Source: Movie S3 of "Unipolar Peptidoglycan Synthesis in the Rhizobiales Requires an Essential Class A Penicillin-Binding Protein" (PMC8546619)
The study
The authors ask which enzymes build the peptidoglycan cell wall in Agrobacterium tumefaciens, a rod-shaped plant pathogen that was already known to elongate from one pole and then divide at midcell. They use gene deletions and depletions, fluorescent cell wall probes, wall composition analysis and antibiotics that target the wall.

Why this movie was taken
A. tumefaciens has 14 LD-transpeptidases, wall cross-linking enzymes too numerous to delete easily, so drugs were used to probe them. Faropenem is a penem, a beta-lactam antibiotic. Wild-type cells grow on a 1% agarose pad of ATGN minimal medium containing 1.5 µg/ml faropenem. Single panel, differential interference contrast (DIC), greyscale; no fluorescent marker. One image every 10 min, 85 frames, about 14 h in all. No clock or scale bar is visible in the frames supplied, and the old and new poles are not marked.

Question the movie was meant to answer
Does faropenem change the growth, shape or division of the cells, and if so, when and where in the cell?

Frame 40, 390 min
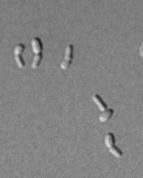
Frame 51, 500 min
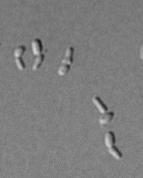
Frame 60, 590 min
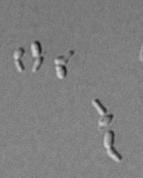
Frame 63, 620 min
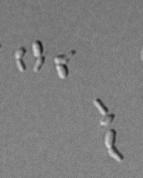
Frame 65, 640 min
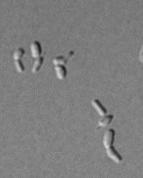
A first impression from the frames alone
One half of a cell empties while the collar and lobe beyond it enlarge. Seen: from about 520 min the narrow half progressively loses DIC relief until a faint strand and a dark polar remnant are left. Over the same interval the collar spreads and the lobe widens and strengthens. Neither vanishes, unlike in whole-cell lysis. Inference: turgor may have driven cytoplasm out of the rigid old half into yielding, poorly cross-linked wall. The inner membrane may then have pulled away or sealed at the collar, so that the cell in effect gave up its old half. Alternatives are that the narrow half leaked behind an unseen seal while the rest grew independently, or that the lobe's gain comes partly from its changed orientation under DIC shading. The unusual point is that the boundary between full and empty lies at the collar edge, not at the visible notch where a septum would be expected.

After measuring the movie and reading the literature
The half-cell turns; it does not empty
Part of one drug-treated bacterium seems to empty in this movie, but it has swung into line with the direction in which the microscope makes shading and still holds most or all of its material, while the rest of the cell swells.

What could not be tested comes first: there is one cell, no fluorescent marker and no real emptied half as a positive control, and a loss below about a quarter cannot be excluded.

Faropenem makes Agrobacterium swell in the growth-pole half while the old half stays a rod; the authors report this and cite this movie. In one of five cells the thin half then appears to fade between about 510 and 600 min, leaving a dark dot and a faint thread, while the collar and lobe beyond it enlarge. The first reader proposed that the cell had given up its old half.

The fading is real as an image: contrast in that half drops by about half while three neighbours stay steady. It is not emptying. DIC shows the slope of optical thickness along one direction only, here about 38 degrees above horizontal. A rod across it has bright and dark flanks; a rod along it shows only its ends. Exactly during the claimed emptying the half swings from 89 degrees at frame 47 to 45 at frame 58 and about 35 later. A full rod, merely turned, reproduces the picture, including the dark dot and the basal mark. At 7 of 7 frames tested, a half with 50% or less, or an empty half with a dense remnant, fits worse. In all 39 frames from 47 to 85 the estimated contents lie between 0.78 and 1.34 of the starting value across three blur settings. Simulated losses of half or more were recovered correctly. The dark tip also lacks a bright partner, so optical thickness does not drop behind it.

Evidence against: around frame 65 the estimate dips to 0.76-0.84 in repeated fits, and 75% fits slightly better than 100% there. The dip reverses later and disappears with a broader blur, so I treat it as model error, not proof of no loss.

In Movie S1, one rod within 8 degrees of shear shows the same dark pole and grey strand and goes on growing, so the look does not mean empty. The wider angle trend there is confounded by pale, non-growing rods and I do not rely on it.

Collar and lobe growth is real: about 4.7-fold and 2.6-fold in model volume, far beyond what the half could supply. That sideways collar growth causes the turn is inference. The boundary at the collar edge is where an aligned rod meets a structure lying across the shear. The swelling is in the paper; the orientation dependence of DIC is stated in PMC10097662. Nothing new remains.

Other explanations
(1) Turgor drives most cytoplasm from the old half into growing wall: at least about three quarters stays; collar plus lobe gain 140 units by f60 against at most about 20 lost; about 2%.
(2) Leak of most contents behind an unseen seal, independent growth elsewhere: same objection; about 2%.
(3) Modest loss or thinning (under about 25%) on top of the turn: the dip at f56-72 is of this size, but returns to 1 or above by f80-85 and vanishes with a broader blur; about 3%, not excluded.
(4) Focus or exposure: 3 of 3 neighbours measured steady; excluded.
(5) Lobe gain from orientation only: rejected, since the model includes orientation and still gives 98 to 254.

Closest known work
PMC8546619 (opened): same movie; same swelling of the growth-pole half beside a retained rod; no emptying claimed. PMC10097662 (opened): conventional DIC has strong orientation sensitivity, contrast along the shear direction and absent in the orthogonal one; same optical cause, not applied to these bacteria. PMC11527210 (opened at search words): LD-transpeptidase mutants and faropenem sensitivity; no half-cell emptying in passages read. PMC5686542, PMC5900048 (abstracts only): Agrobacterium growth and division defects, lysis on FtsZ loss; no half-cell emptying stated. Nothing is left as new biology.

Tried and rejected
Regularised phase inversion: streaks along shear, not used for numbers. One-sided integration: gives 1.5-1.8 before and 1.7-2.4 after, but streaks a dark tip along the strand, so only supporting. Left-edge rod in frames 1-4: clipped, not decisive. Free shear angle: 35.6-39.8 deg, no change. Movie S1 relief against angle: 0.36 at 0-10 deg (n=2) and 0.85-1.08 at 35-91 deg (n=5), but on re-inspection one of the two aligned objects is a pair of cells and some 10-20 deg rods are pale and never grow, so that group trend is confounded by cell state; I rely on the single 7-8 deg rod followed over time. Signal moment per length there was also lower in aligned groups (4.2-4.8 against 5.1-5.8), perhaps for the same reason. Two pale, non-growing rods (moment 65-106, against 112-198 in the other 8 objects at frame 1) suggest that the moment detects low content, but their state is unproven. No real half-emptying event was available as a positive control; that test is simulated only.

